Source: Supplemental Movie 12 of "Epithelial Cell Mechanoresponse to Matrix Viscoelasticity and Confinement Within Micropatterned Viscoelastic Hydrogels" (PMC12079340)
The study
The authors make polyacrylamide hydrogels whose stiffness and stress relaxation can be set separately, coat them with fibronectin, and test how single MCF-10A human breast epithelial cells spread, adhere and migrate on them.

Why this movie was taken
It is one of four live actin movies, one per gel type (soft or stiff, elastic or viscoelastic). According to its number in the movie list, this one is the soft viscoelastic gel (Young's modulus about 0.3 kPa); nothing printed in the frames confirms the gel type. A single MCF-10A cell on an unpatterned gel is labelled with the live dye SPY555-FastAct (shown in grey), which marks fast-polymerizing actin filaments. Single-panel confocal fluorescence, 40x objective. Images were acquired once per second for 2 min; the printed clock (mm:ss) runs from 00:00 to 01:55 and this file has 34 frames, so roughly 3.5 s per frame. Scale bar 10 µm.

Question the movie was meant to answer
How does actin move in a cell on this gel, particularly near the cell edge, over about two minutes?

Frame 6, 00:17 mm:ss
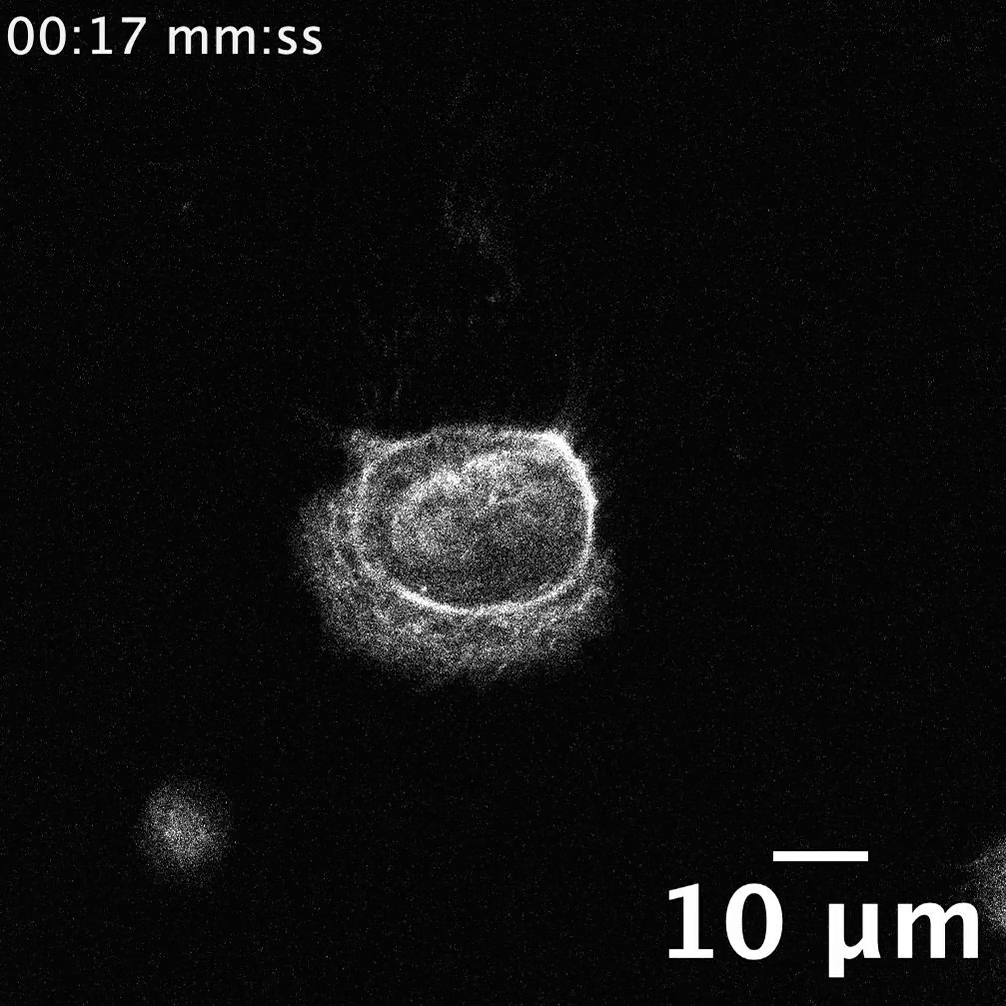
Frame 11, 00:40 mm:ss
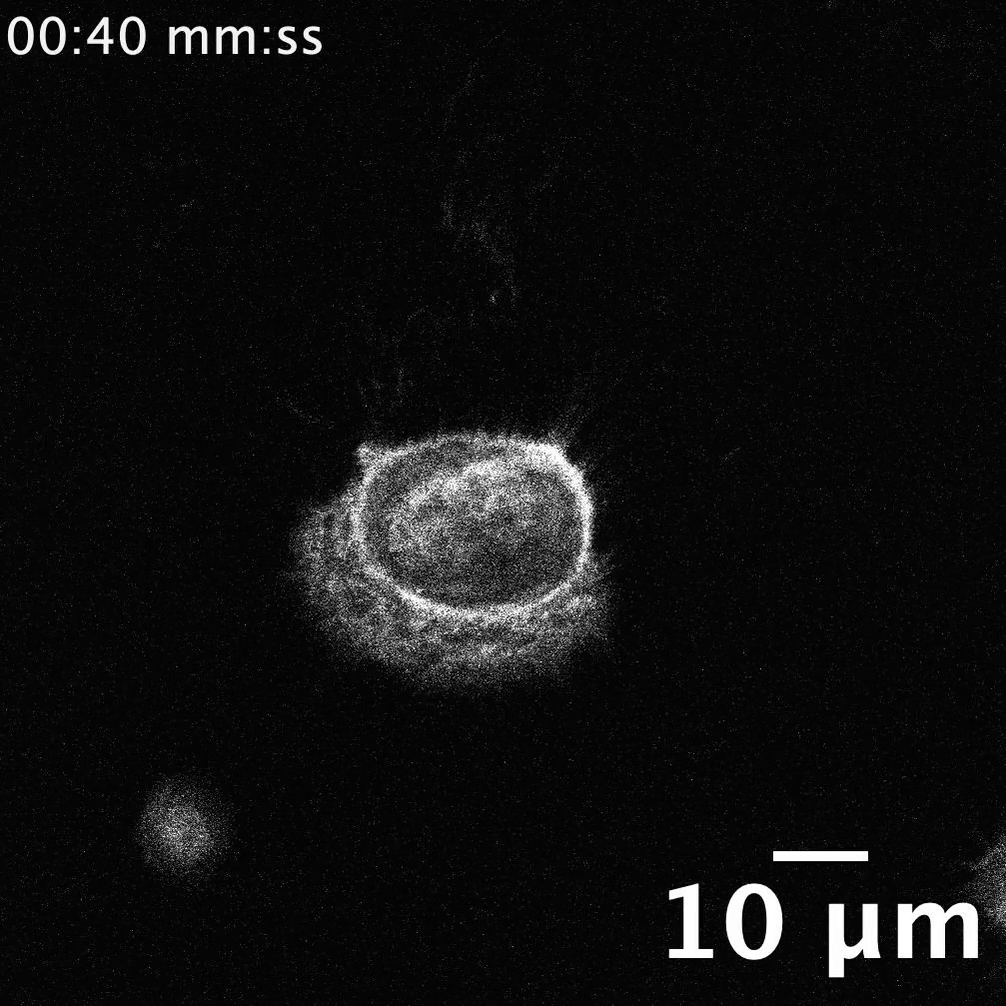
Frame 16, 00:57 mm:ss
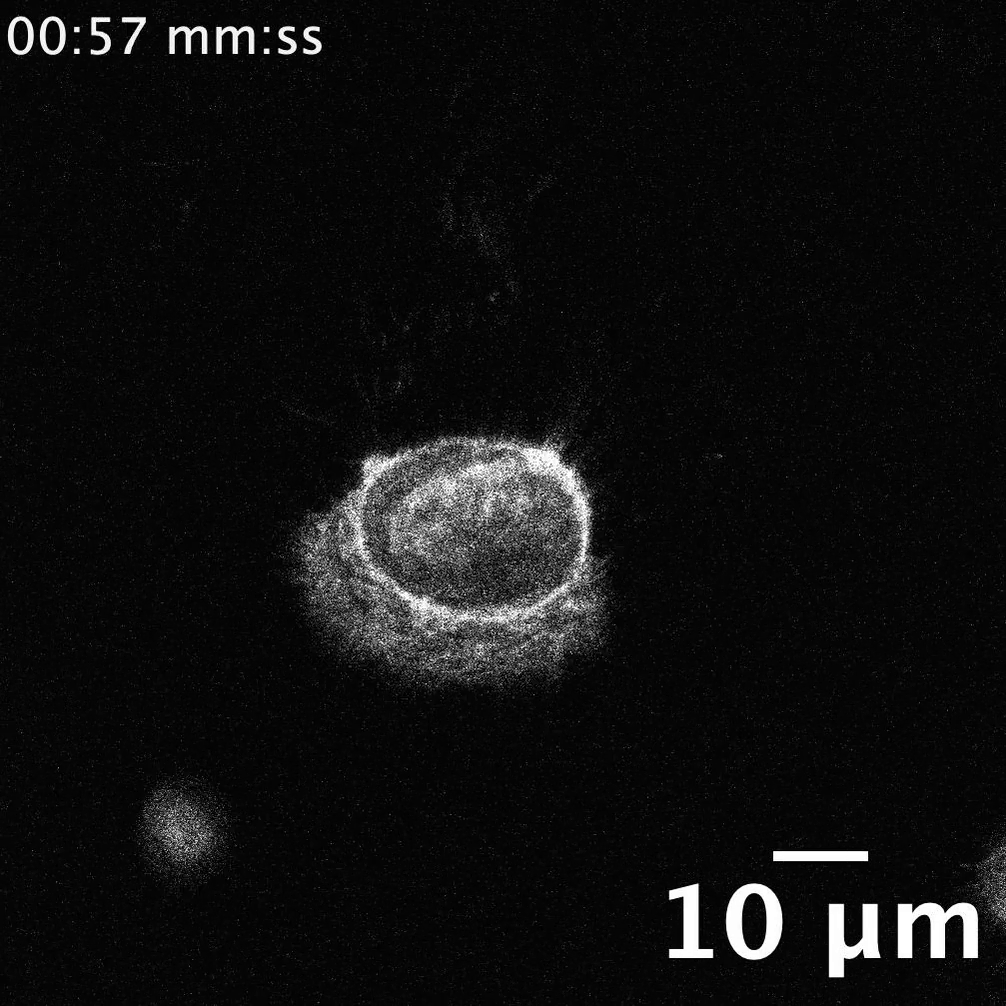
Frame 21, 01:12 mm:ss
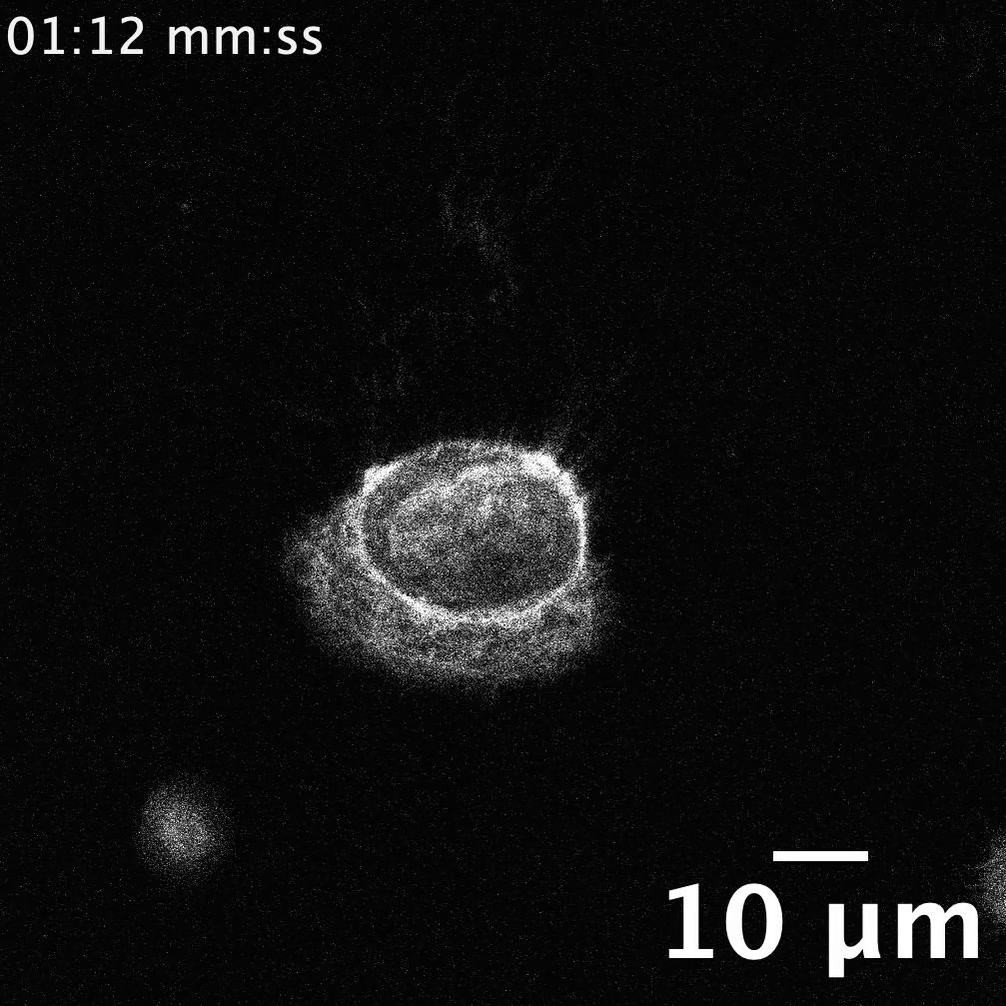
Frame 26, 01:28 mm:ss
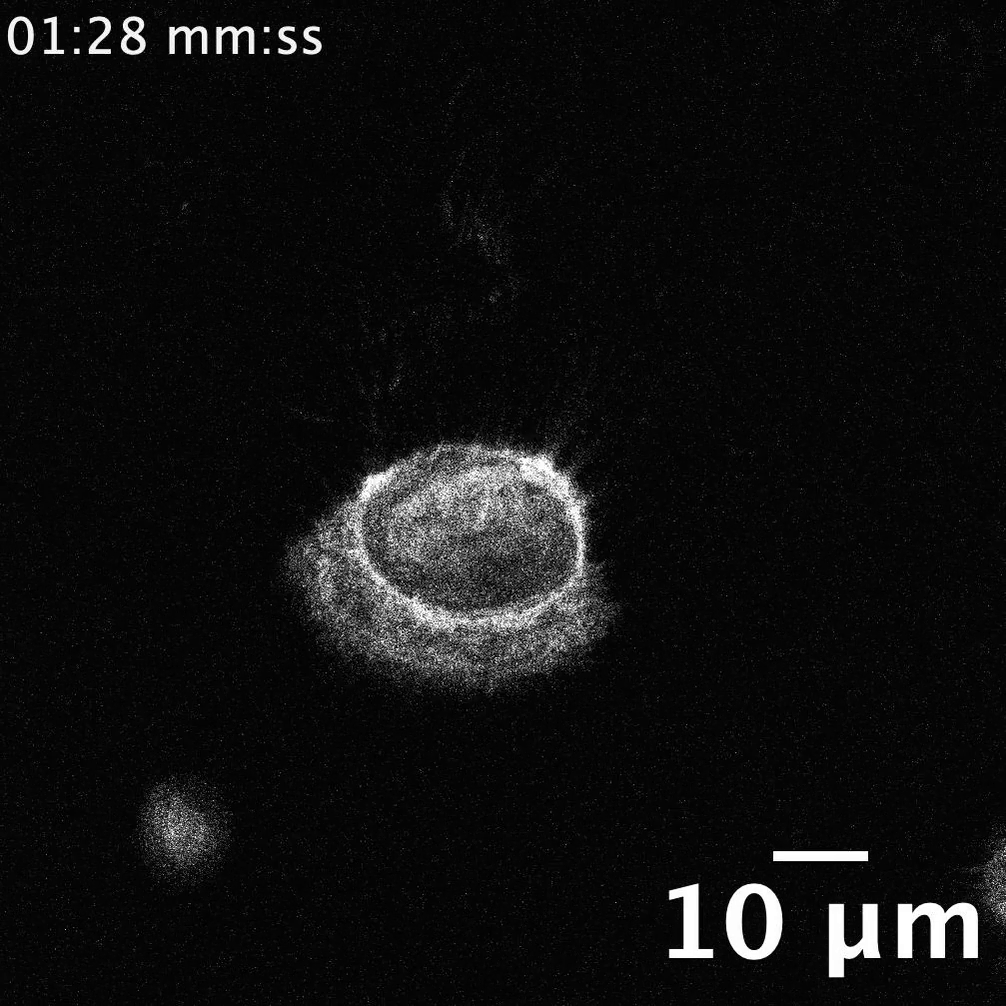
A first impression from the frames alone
Left-behind strands move away from the cell as the nearby corner withdraws, with the shift fading with distance. The nearest strands shift away from the cell by about 1.8 µm over the movie, while the farthest shift only about 0.2 µm, which argues against stage drift. The shift grows gradually alongside the corner's withdrawal. A soft substrate that had been pulled toward the cell would relax in this way as traction falls, so the trail may act as an unplanned traction sensor. If so, the gel still held elastic strain that the cell was supporting. On a stress-relaxing gel, the lag between corner withdrawal and recoil, and any strain left over, would separate elastic recoil from creep. An alternative is that the strands are slack cellular fibres shortening toward their own distal anchors, with the gel not moving at all.

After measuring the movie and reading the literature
Threads shift outward as cell corner withdraws
In one breast cell, actin-stained threads behind the rear corner slide up to 2 µm away from it as the corner pulls in, while threads more than 15 µm back barely move; the soft gel springing back is the likeliest reason, but nothing in the movie labels the gel.

What is missing comes first: nothing in these movies labels the gel, so whether the gel itself moved could not be tested. What follows is one cell on the soft viscoelastic gel, with one partial repeat on the stiff elastic gel.

A breast epithelial cell leaves faint actin-stained threads behind it. Over two minutes its rear left corner withdraws about 3.9 µm. The first reader said nearby threads move away from the cell and far ones do not; the pixels agree. After drift removal, 5 of 6 features within 13.4 µm of the corner moved outward by 2.1 to 0.5 µm, falling with distance. The four independent features beyond 15 µm moved less than 0.2 µm. The sixth near feature, one limb of an arch, moved only 0.2 µm. The nearest threads follow the edge closely (r about 0.99); whether they lag cannot be told. Stable brightness argues against focus drift.

Two explanations remain. Either the gel springs back as the cell's pull falls, or stretched cell remnants shorten over a still gel. The distal tip of the nearest thread travels with the rest, and separate threads shift together, which favours the gel. A released point force fits far better than drift alone (chi2 61 against 530), at about 8 nN for 0.3 kPa. But the fit is imperfect: the shift falls faster than 1/r beyond 12 µm, and the arch's two limbs differ. Both would suit anchored remnants, and I did not fit that rival as a model.

In S9 a tail retracts about 7 µm; 3 of 3 debris spots in line with it move outward by 10.5, 7.3 and 1.8 px, and two spots near an advancing edge move inward. Two distant spots stay within 0.6 px; others farther than 176 px mostly stay within about 2 px. The nearest in-line spot may be tethered to the tail. S11 and S10 show no such tail; their debris mostly moved 1 px or less, with exceptions up to 2.5 px (S11 spot) and 3.2 px (S11 peak beside the cell, likely a fibre). They are weak controls.

I favour gel relaxation at about 65%, remnant shortening at about 28%, with a mixture possible. Separation of elastic recoil from creep is not supported, and the S9 gel is elastic.

The source figure for these movies plots only leading-edge flow, and I found no mention of the trail in the passages read. Gel relaxation after release is the basis of traction microscopy, including on viscoelastic polyacrylamide. What is left as new is modest: a cell's own trail as an accidental marker. Beads beneath a retracting corner would decide it.

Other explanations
(a) Stretched membrane/actin remnants shorten toward distal anchors, gel still: probability about 0.28. For: a fibre visibly joins the corner to the near thread; the two limbs of one arch moved differently (4.4 and 1.9 px); the near blob bends and brightens (5.8 to 7.5); motion is mostly along thread axes; the steep fall-off would fit anchored tethers. In S9 the nearest debris lies along the tail's own fibre, so it may also be tethered. Against: distal tip of the nearest thread translates; separate threads move together; S9 spots near the advancing edge move the other way. (b) A mixture of gel recoil and slackening near the corner is compatible with everything measured and cannot be separated here. (c) Stage or focus drift: about 0.04; common drift is only about 2-3 px and intensity is stable. (d) Active outward pushing: about 0.03; no protrusion at that edge.

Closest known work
Nearest opened: PMC7334032 (passages): traction microscopy on viscoelastic polyacrylamide, beads imaged before and after cell removal with at least 200 s for relaxation. Same: gel displacement relaxes when the cell's pull goes. Differs: embedded beads and whole-cell removal, not a trail during retraction. PMC13335583 (passages): viscoelastic traction microscopy with beads, linear polyacrylamide and alginate, including mammary epithelial cells; names protrusion retraction as relevant. PMC10431708 (passages): fibroblast tracks from retraction fibres, anchored by integrin β5, deposited on glass and polyacrylamide; tracks lack filamentous actin, and no recoil in the passages read. Abstracts only: PMC5674152, PMC9950420 (retraction fibres, migrasomes), PMC5056408 (printed fiducials for reference-free traction). PMC8390443 could not be opened. Left as new: only a cell's own left-behind threads showing a graded shift during rear withdrawal.

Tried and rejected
Drift-only model rejected. The force-pair fit had the lowest AIC (55.8) but collapsed to two nearly coincident huge opposite forces, so its force is not used. The right-hand spot moved outward 11 px but fades and smears: not used. Peak tracking in S9 locked onto fibres near the cell; compact debris was re-tracked by centroid. Lag analysis is inconclusive: answer depends on the edge column and the thread. Talin S14 has no trail. Three traction/trail searches returned mostly unrelated work.

